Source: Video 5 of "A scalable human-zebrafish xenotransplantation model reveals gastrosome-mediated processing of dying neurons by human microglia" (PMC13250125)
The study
The authors differentiate human induced pluripotent stem cells into microglia-like cells, inject them into the optic tectum of zebrafish embryos 2 days after fertilisation, and film the living, anaesthetised embryos to study how the human cells behave and handle dying neurons.

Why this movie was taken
Many of their transplants use irf8 mutant hosts, which lack their own microglia. Here the host has its own microglia. Human cells (labelled zf-iMG) carry cytoplasmic GFP, shown in green; endogenous zebrafish microglia (labelled Endogenous MG) express nitroreductase-mCherry (fms:Gal4, UAS:nfsB-mCherry), shown in purple. No drug treatment is mentioned for this movie. One panel, spinning-disc microscope. The printed clock runs from 00:00 to 04:48 over 97 frames, which fits hours:minutes at 3 min per frame. The scale bar length, exact embryo age and any further host mutation are not stated for this movie.

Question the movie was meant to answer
How do the transplanted human cells and the host's own microglia behave over time when both are in the same brain?

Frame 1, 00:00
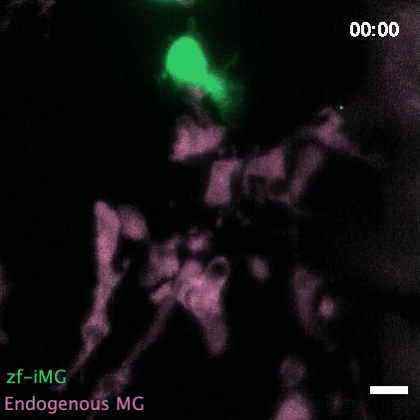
Two sets of brain macrophages share this optic tectum. Host microglia come from macrophages that colonise the young zebrafish brain, drawn there largely by dying neurons. In the young tectum they scan with thin actin filopodia, and capture corpses mainly with thicker branches that also contain microtubules, carrying the phagosomes back to the body (PMC9674339). The human cells were made in culture and injected, so they must read fish cues through human receptors. The movie asks whether they move and survey as the residents do, and whether the two populations avoid, contact or eat each other.

At the start, the host microglia are numerous and varied: some are compact and angular, others stretch into long processes with swellings. In the central cluster, mCherry, which fills the cytoplasm, rings a round dark space, probably a phagosome holding engulfed material. Small round mCherry bodies may be fragments or cells cut by the optical plane. Since fms also drives expression in some pigment cells, not every elongated cell is certainly a microglia.

One human cell lies mostly in view, with a rounded body, one blunt process toward the hosts and a few fine projections; another is cut off at the edge. A faint host extension reaches toward the human cell, but touch is unproven, and saturated GFP would hide any vacuoles inside it.

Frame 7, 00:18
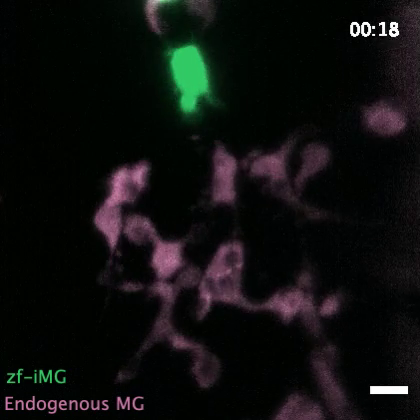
The host microglia are patrolling and repositioning within minutes, while the human cell changes shape but barely travels. The host microglion nearest the human cell stretches along its flank by 00:06 and slides past; by 00:18 mCherry curves around the second human cell at the edge, probably the same microglion. The faint extension noted earlier therefore likely led to contact, although out-of-focus overlap could mimic touch. The human cell keeps its GFP and outline, so this looks like brushing past or inspection rather than engulfment. It first withdraws its process and rounds up, then pushes out a new blunt one toward the hosts, so its cortex is active; whether contact triggered the withdrawal is unknown.

The long host cell shifts its mass forward and loses its rear tail, probably through actin protrusion followed by myosin-driven retraction. The central microglion keeps its dark vacuoles, supporting the phagosome reading, while a process spans the gap between it and a neighbour. Below it, another microglion grows a bulb-tipped branch, possibly probing for debris.

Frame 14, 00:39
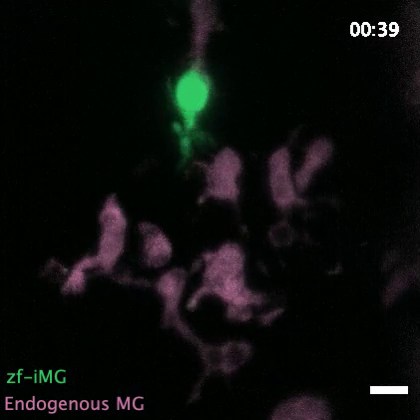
The human cell now switches from blunt protrusion to fine, branched probing. It sends a short GFP extension back along the overlying host process around 00:30-00:33, withdraws it, then builds a branched arbor toward the host cluster by 00:36-00:39. Its body rounds up and shifts less than one cell length the same way, so it polarises and probably samples local cues, though no touch is resolved. A host process still abuts its rear without visible GFP loss or uptake. The second human cell leaves view.

The host microglia remodel faster. The leftmost one throws out a long tail by 00:24, then draws its body after it and bends into a new direction. Links within the cluster form and break within one or two frames, leaving one cell separated and compact. The branch below shrinks by 00:33, then regrows with a looped tip around a dark space; a thin mCherry ring also appears beneath the paired cells. These are probably phagocytic cups or phagosomes, but their cargo is unlabelled. The central cell's vacuoles fade from view by 00:39, perhaps by moving out of focus.

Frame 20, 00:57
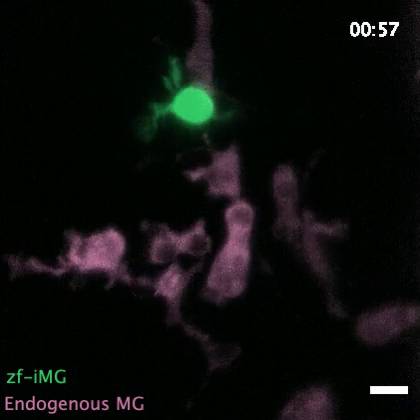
The human cell now surveys from an almost fixed position by replacing its processes one after another. The arbor facing the hosts fans out and swings aside by 00:45, then thins by 00:51 into one slender process with a swollen tip. That process shortens to a stub by 00:54, while new branches grow from other sides of the body. Actin assembly has probably shifted around its cortex, so the earlier polarity toward the hosts was temporary. The nearest host microglion sends fine tips up to the human body between 00:42 and 00:45, yet neither cell visibly takes up the other's label.

The host microglia again move further. The leftmost forms an mCherry ring at a process tip at 00:42; the ring is gone by 00:45, and a dark vacuole appears in its body by 00:48. This fits a phagosome drawn inward, though the cargo is unlabelled. The central microglion, its arms looped around a dark space at 00:42, stretches toward the microglion above it, leading with a vacuole-like bulb, and withdraws its long tail by 00:57.

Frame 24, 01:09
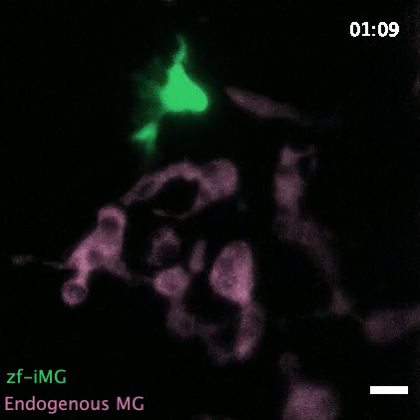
The host microglion lying over the human cell now leaves it. It bends around the human body at 01:00, sends a leading process out past the far side by 01:03, draws its tail in, and is separated by 01:09 without visible GFP. This supports passing contact rather than engulfment. The human cell meanwhile spreads a broad, hazy GFP fan away from the departing host by 01:06, then resolves it into a slender process and a bright-tipped one toward the host cluster by 01:09. Its actin cortex probably switched from sheet-like to narrow protrusion; whether the host's departure triggered this is unknown.

The nearest cluster microglion sends a vacuole-bearing arm toward the paired rings by 01:00, thins it by 01:06, and by 01:09 arches another toward the leftmost microglion. That cell gains ringed bulbs at two process tips, probably phagosomes or forming cups. The central microglion reverses, retracting its upward bulb and extending a thick process downward by 01:06, so its earlier advance was temporary.

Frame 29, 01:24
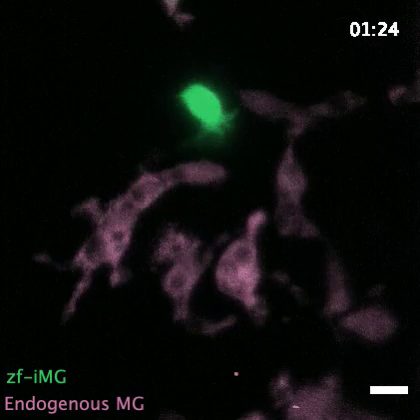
The human cell reverses its polarity almost in place. It still branches away from the departing host at 01:15, begins extending from its opposite side at 01:18, and by 01:24 has only a fan on that new side, its body edging the same way. Actin assembly has probably moved across its cortex. A bright GFP rod beside it at 01:21 is probably a retracting process, but could be a shed fragment; it is gone by 01:24.

Host contact continues: a thin process descends to the human body at 01:15 and withdraws by 01:18. Its source at the tissue edge carries both signals from 01:12 to 01:24. Other hosts of equal mCherry brightness show almost nothing in the GFP channel, so mCherry bleed-through does not explain it; GFP uptake, overlap with a human cell or autofluorescence remain possible. The host called departing stays beside the human cell, while its far end branches and meets a neighbour.

The arched microglion moves its vacuole-bearing arm against the leftmost cell, until shared mCherry hides any boundary; fusion is unproven. The central microglion withdraws its lower process and forms a ringed bulb above by 01:15, which is gone by 01:21. A dark spot then lies in its upper body, but its body already held such spots at 01:09 and 01:15, so inward transport of a phagosome is only one reading.

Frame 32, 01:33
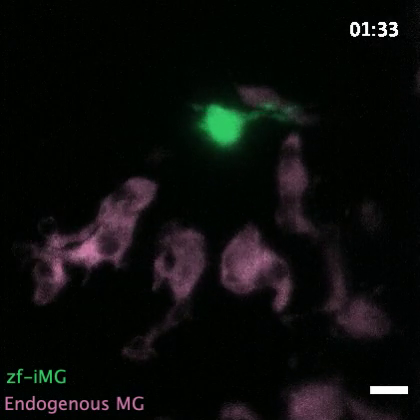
The human cell now commits to the side it had just polarised toward: its fan swings toward the neighbouring host microglion by 01:27, narrows into one long process by 01:30, and by 01:33 runs along the host's flank with a beaded, forked end. The body follows by about half a cell length, leaving short rear projections, probably actin-led protrusion with rear contraction. This time the human cell makes the approach, although overlap in depth could mimic contact and no label transfer is resolved. That host loses its far branch and, by 01:33, its link to the neighbour below.

The arm extending from the merged host pair toward the human cell tapers and retracts, while new ring-tipped processes grow on the opposite side. At 01:30 an internal edge reappears, favouring two overlapping cells over fusion. The central microglion replaces its upward bulb with a side arm hooked around a dark space, and its neighbour sends down a long process with a ringed end, probably phagocytic probing.

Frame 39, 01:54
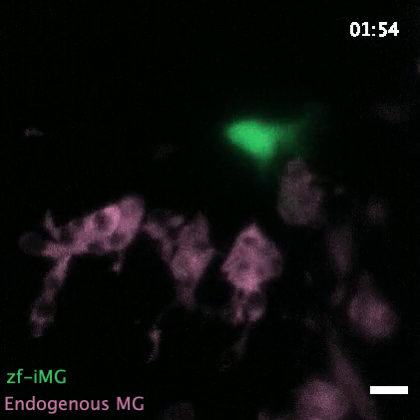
The human cell's contact with the host microglion ends when the host leaves. The host slides off along the GFP process by 01:39 and is almost out of view at 01:42, with no resolved label transfer. The process shortens and a long projection grows from the opposite side, so the commitment I described lapsed. The cell then spreads, and between 01:48 and 01:54 its body moves most of a cell width in the departed host's direction, behind a hazy fan. This is a burst of translocation, probably actin-led with rear contraction; whether it follows the host or a shared cue is unknown. It now lies close to a second host, which had rounded up after retracting its tail.

The central microglion withdraws its hooked arm, briefly reaches its neighbour at 01:39, then shows several body vacuoles and sends down ring-tipped processes, consistent with phagosome uptake. That neighbour bridges toward the leftmost pair by 01:54, where a bright-rimmed vacuole appears in the upper body, probably a phagosome, though its cargo is unlabelled.

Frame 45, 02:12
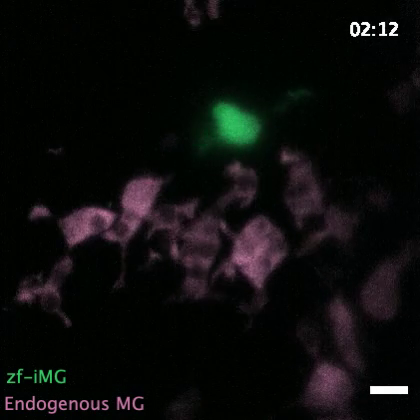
The human cell again reverses rather than migrating onward. It builds a long, bead-tipped process in the departed host's direction by 02:00, and its body edges that way. The beaded tip is gone by 02:06, and by 02:12 the body has slipped back most of a cell width and rounded up, so the burst at 01:54 was not sustained; only a faint GFP thread still points after the departed host. A short process also reaches toward the second host at 02:03-02:06 and withdraws without a resolved touch. At 02:00 an arm hooks around a dark space on the opposite side and fills in by 02:06. This could be a phagocytic cup or simply a curling process, as no cargo is labelled.

The neighbour of the central microglion reaches toward the human cell: a thin process appears by 02:06, swells into a bulb at 02:09 and curls just short of the human body at 02:12, probably by branch extension followed by cytoplasmic inflow. The central microglion and this neighbour briefly join processes around a dark gap at 02:03-02:06, then part.

The leftmost pair resolves into two bodies joined by a vacuolated bridge, which supports overlap rather than fusion. By 02:12 the lower cell's long process looks detached, though its link may have left focus.

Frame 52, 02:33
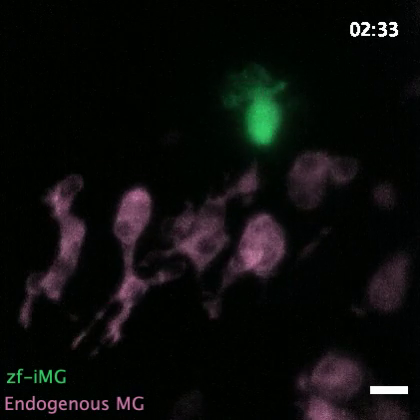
Two hosts and the human cell now probe one another at close range, after which the human cell reverses. It rounds up at 02:18 while the neighbour's arm, shortened at 02:15, regrows; at 02:21 the arm's tip reaches the human body, and a slender process from the two-lobed host bends to the end of a fine GFP process. Both are probably contacts, though depth overlap could mimic them. The human cell pushes out beside the arm's tip by 02:24 and sends a narrow process to the two-lobed host by 02:27. GFP overlying that host rises about threefold at 02:27 and is back to its earlier level by 02:33, favouring transient contact or overlap over uptake. A ruffled fan now covers the opposite side, so actin assembly probably switched poles within about three minutes. The neighbour's arm still points at the human body.

The leftmost pair separates between 02:24 and 02:27, strengthening the case against fusion. The lower cell draws its body into its ring-tipped process, whose visible link at 02:15 corrects the apparent detachment, then extends a ringed tip back up. Its former partner thickens its descending process, probably by cytoplasmic inflow, and branches, with one arm looping around dark spaces toward the neighbour, consistent with phagocytic probing.

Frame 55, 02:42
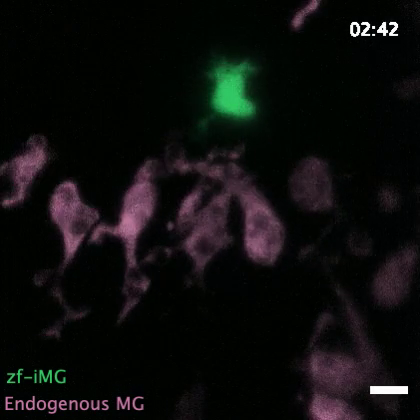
The human cell now follows its new polarity with real movement. Its ruffled fan narrows at 02:36, the body stretches into a spindle by 02:39, and by 02:42 it has pulled forward about one cell width behind a fresh fan, leaving a blunt rear lobe. This fits actin-led protrusion with rear contraction. It moves away from the host cluster, though a faint GFP process still points back. The two-lobed host has withdrawn its second lobe and shows no GFP.

The central microglion repolarises: its lower tail disappears while it sends a thick arm upward, hooking just short of the human cell at 02:39. By 02:42 that arm joins an mCherry canopy with the neighbour's processes, reaching toward the leftmost pair's former upper partner. Overlap hides the boundaries, so fusion is unproven; the hosts may be probing shared debris. The former pair has also touched again through a side arm, after the lower cell gathered its body upward. New hosts enter at two edges, confirming active patrol.

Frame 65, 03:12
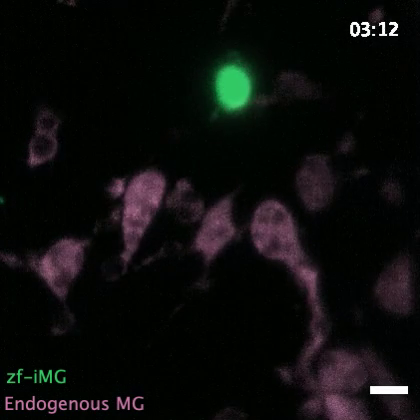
The human cell stops migrating and returns to probing, so its forward pull at 02:42 was another short burst. From 02:48 it branches back toward the host cluster; a bulb-like GFP tip at 02:57 becomes one long, thin process by 03:03, which then retracts, leaving a nearly smooth, round body by 03:12. Meanwhile a faint host microglion, first visible at 02:45, reaches its flank by 02:54-02:57, where a small tip carries both labels, and it remains alongside. The blended signal is gone from that flank by 03:00, so this is probably a GFP process meeting the host, or depth overlap, rather than uptake.

The mCherry canopy comes apart by 02:57, arguing against fusion. The central microglion briefly bridges to its neighbour again at 03:03-03:06, then by 03:12 drives a long, thick process the opposite way, reaching the hosts below.

The leftmost pair's lower cell stretches away from its partner by 02:48 and gathers into a compact body farther off. The partner's ringed side arm disappears after 02:57, while rings persist at its descending tip. The newly arrived host above narrows to two rings by 03:12, probably large phagosomes, though its body may be leaving focus.

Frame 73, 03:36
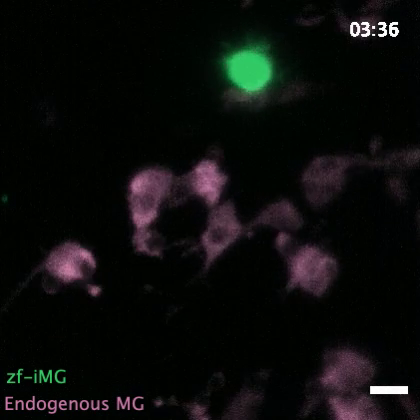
The human cell slowly resumes moving away from the host cluster. It puts out a single process in that direction by 03:21, withdraws it by 03:33, then shows a short, hazy fan at the same pole. Its body advances about half a cell width, so its polarity outlasts the individual process. The faint host spreads beneath its rear without resolved GFP uptake, so this is close contact or depth overlap.

The central microglion shortens its long process from 03:15, yet its body flows the same way between 03:24 and 03:33 and rounds up about one cell length on. This time the process led to translocation, probably with rear contraction. A trailing lobe still reaches its neighbour.

That neighbour's branch toward the human cell is withdrawn by 03:27. From 03:18 the leftmost pair's upper partner has a double outline split by a dark line, so a second microglion probably lies over it. A process grows from this double body toward the human cell by 03:33, and by 03:36 it ends in a bright, nearly separate lobe, probably the second cell's body flowing along it; the hosts together frame a dark gap. The lower cell's dark notch resembles a phagocytic cup, cargo unlabelled. The two-ringed host collapses into thin branches and fades, probably leaving focus.

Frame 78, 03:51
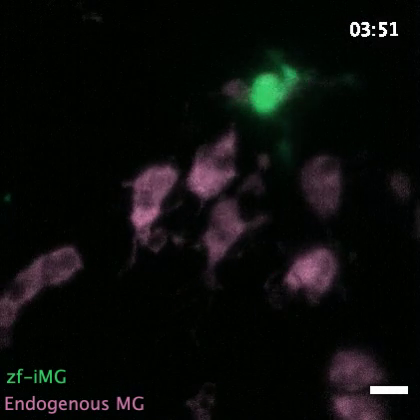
The human cell reverses again, undoing its slow advance away from the hosts. From 03:42 it branches on several sides, and by 03:51 its body has slipped more than half a cell width back toward the cluster. One GFP process points that way and others the opposite way, so protrusion is not setting a single direction. The faint host beneath it gathers into a small lobe at its flank without resolved GFP uptake.

The bright lobe beside the upper partner becomes a separate vacuolated body tapering toward the human cell, which supports its being a microglion of its own. Below it, the neighbour sends up a thin process by 03:45 that swells at its tip, probably by cytoplasmic inflow, and ends near the descending GFP process; touch is unproven.

The leftmost lower cell's notch appears as an enclosed dark vacuole at 03:39, supporting phagosome closure. Its mass then flows along its tail to the edge and partly back. The central microglion drops a ring-tipped process that soon fades.

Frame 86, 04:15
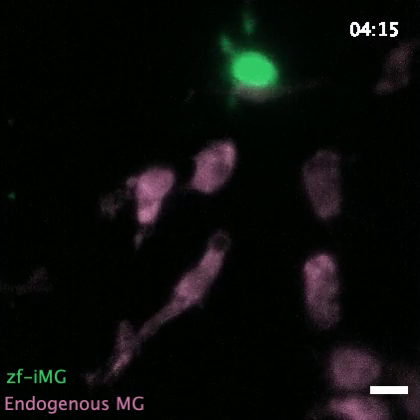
The human cell reverses once more: it ruffles and spreads over the faint host at 03:54, throws out a process away from the cluster at 03:57, then pulls in and is nearly round by 04:03-04:06. It probes that same side again with one long, slender process at 04:09, which gives way to a hazy fan at 04:12 and two slender processes by 04:15, and the body ends over half a cell width that way. So single processes last only minutes, while the side they come from persists. The faint host gathers beneath it, sending out a thin process, with no resolved GFP uptake; the blended signal there is probably overlap.

The hosts also withdraw from this site. The central microglion's neighbour loses its upward processes by 04:00, stretches a long process the opposite way, and its body flows along it, leaving a ringed rear tip. This fits branch extension followed by rear contraction. The central microglion retracts a thick side process to a ring-tipped thread by 04:06, then elongates toward the hosts below. The vacuolated host loses its taper toward the human cell and rounds up, while the leftmost lower cell leaves view, ending the dense clustering.

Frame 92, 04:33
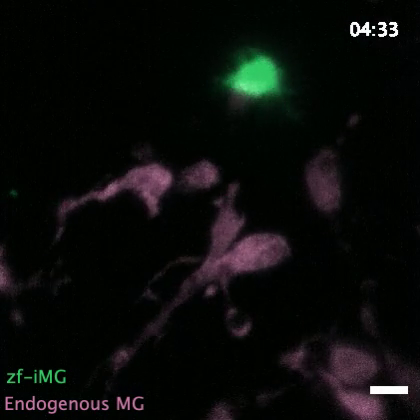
The central microglion now turns and crawls to its neighbour, a rapid relocation of more than a cell width in about six minutes. It pushes out a thin, branched process by 04:21, reaches the neighbour by 04:24 and thickens the process by 04:27. Its vacuolated body then flows along it, and by 04:33 the cell lies against the neighbour with its rear gathered in. This fits branch extension, then rear contraction; the sequence suggests directed attraction, but the cue is unknown. Shared mCherry hides the boundary, so fusion is unproven. Branches below their crossing thin to a ring-tipped thread, probably phagocytic probing, of uncertain ownership.

The neighbour had reversed first: its cytoplasm flowed back into the ringed end by 04:21, so the "rear" I described became a front. The upper partner extends a long process away, and a host below frames a dark space, possibly a phagocytic cup.

The human cell tapers away from the hosts until 04:27, then withdraws by 04:30, returning almost to its starting position, with a fine new process on the side of the host beside it. The faint host beneath shrinks, without resolved GFP uptake.

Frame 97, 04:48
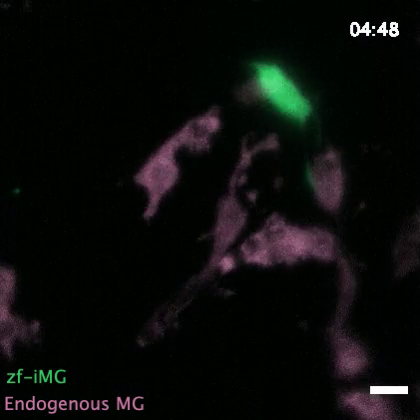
The human cell makes another host-directed approach, this time with its body following. It extends a bulb-tipped process by 04:39, lengthens it by 04:42, and cytoplasm fills its base by 04:45. By 04:48 the body is a spindle shifted more than half a cell width, with a thin GFP process along the flank of the host beside it. This fits actin-led protrusion with rear contraction; contact is likely, but no label transfer is resolved.

The hosts converge as well. The upper partner withdraws its long process and sends one toward the human cell by 04:42; its tip swells and holds a dark vacuole by 04:48, suggesting a phagosome. The vacuolated host beside it is no longer visible from 04:39, so it has left focus or lies under the partner. The central microglion's neighbour also extends upward and branches, short of the human body.

The central microglion stayed only briefly: its body streams away from the neighbour, loses its ring-tipped thread, and by 04:48 a gap separates their bodies, arguing against fusion, although a bright rear tip still lies on the neighbour's stalk. Its vacuolated body now bridges to a host below, boundary unresolved. Throughout, both populations repeatedly approach and part, without demonstrated engulfment of each other.

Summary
Resident microglia and an injected human microglia-like cell share this tectum, both surveying with processes that extend and retract within minutes. The movie does not show what drives them; in zebrafish microglia thin filopodia are actin-based and thicker, phagocytic branches also contain microtubules (PMC9674339). From 00:18 the hosts patrol, bridge to one another and part, and they relocate more. Ringed tips at 00:42 and 01:09 and the vacuole that closes around 03:39 fit phagosomes, though cargo is unlabelled. The most complete host crawl runs from 04:21 to 04:33, when the central microglion extends a process to its neighbour and its body follows; its body leaves by 04:48.

The human cell mostly probes near one spot, branching at 00:39, switching poles by 01:24 and 02:33, and moving in short bursts (01:54, 02:42, 04:48). Many advances reverse: its path adds up to more than ten cell widths, its net shift to about two. Hosts pass along it at 00:06–01:09, reach it at 02:21, and one lies beside or beneath it from about 02:54. It approaches hosts at 01:33, 02:27 and 04:48; GFP overlying the host at 02:27 is gone by 02:33.

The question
The movie answers this partly. Both populations remain motile and keep reshaping for nearly five hours in one brain. They repeatedly come close and probably touch (00:18, 01:09, 01:33, 02:21, 04:48), then usually separate, so neither strict avoidance nor stable attachment is evident. No engulfment of either population by the other is demonstrated. The tracked human cell dims around 01:48–02:39 and recovers, as a focus change would cause. One host at the tissue edge carries real signal in both channels at 01:12–01:24, so GFP uptake there is not excluded. Only one human cell can be followed, host identities are sometimes uncertain, and overlap in depth can mimic contact. Saturated GFP hides vacuoles for much of the movie, so visible vacuole numbers cannot be compared; in Video 3, where GFP is dimmer, human cells do show dark vacuoles and ringed tips. The human cell's phagocytosis remains untested here.

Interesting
First, the human cell repeatedly reverses polarity (01:24, 02:12, 02:33, 03:51). Human cells in Video 3 likewise replace processes around nearly fixed bodies for two hours, and the one in Video 1 moves in bursts and pauses, with no labelled host cells shown, so ordinary surveillance is more likely than a response to hosts. Weak sensing of fish cues stays possible. Actin and centrosome reporters, many tracked cells, and local ATP or neuron ablation would test it.

Second, hosts tolerate a living foreign cell despite repeated proximity. It may lack eat-me signals such as exposed phosphatidylserine, or compatible inhibitory signals may protect it. I am moderately confident of tolerance in this cell, not of mechanism. Annexin-type reporters, z-stacks and CD47-deficient human cells would help.

Third, a host process tip forms a ring just before dark spaces appear in its body (00:42–00:48). Capture at branch tips with transport to the body is established in the young zebrafish tectum (PMC9674339), so this is a likely reading. Focus changes could mislead, and a similar sequence at 01:15–01:21 is weaker because the body already held dark spots. Labelled apoptotic neurons, a phagosome-membrane or acidification reporter, and faster volumetric imaging could follow cargo.

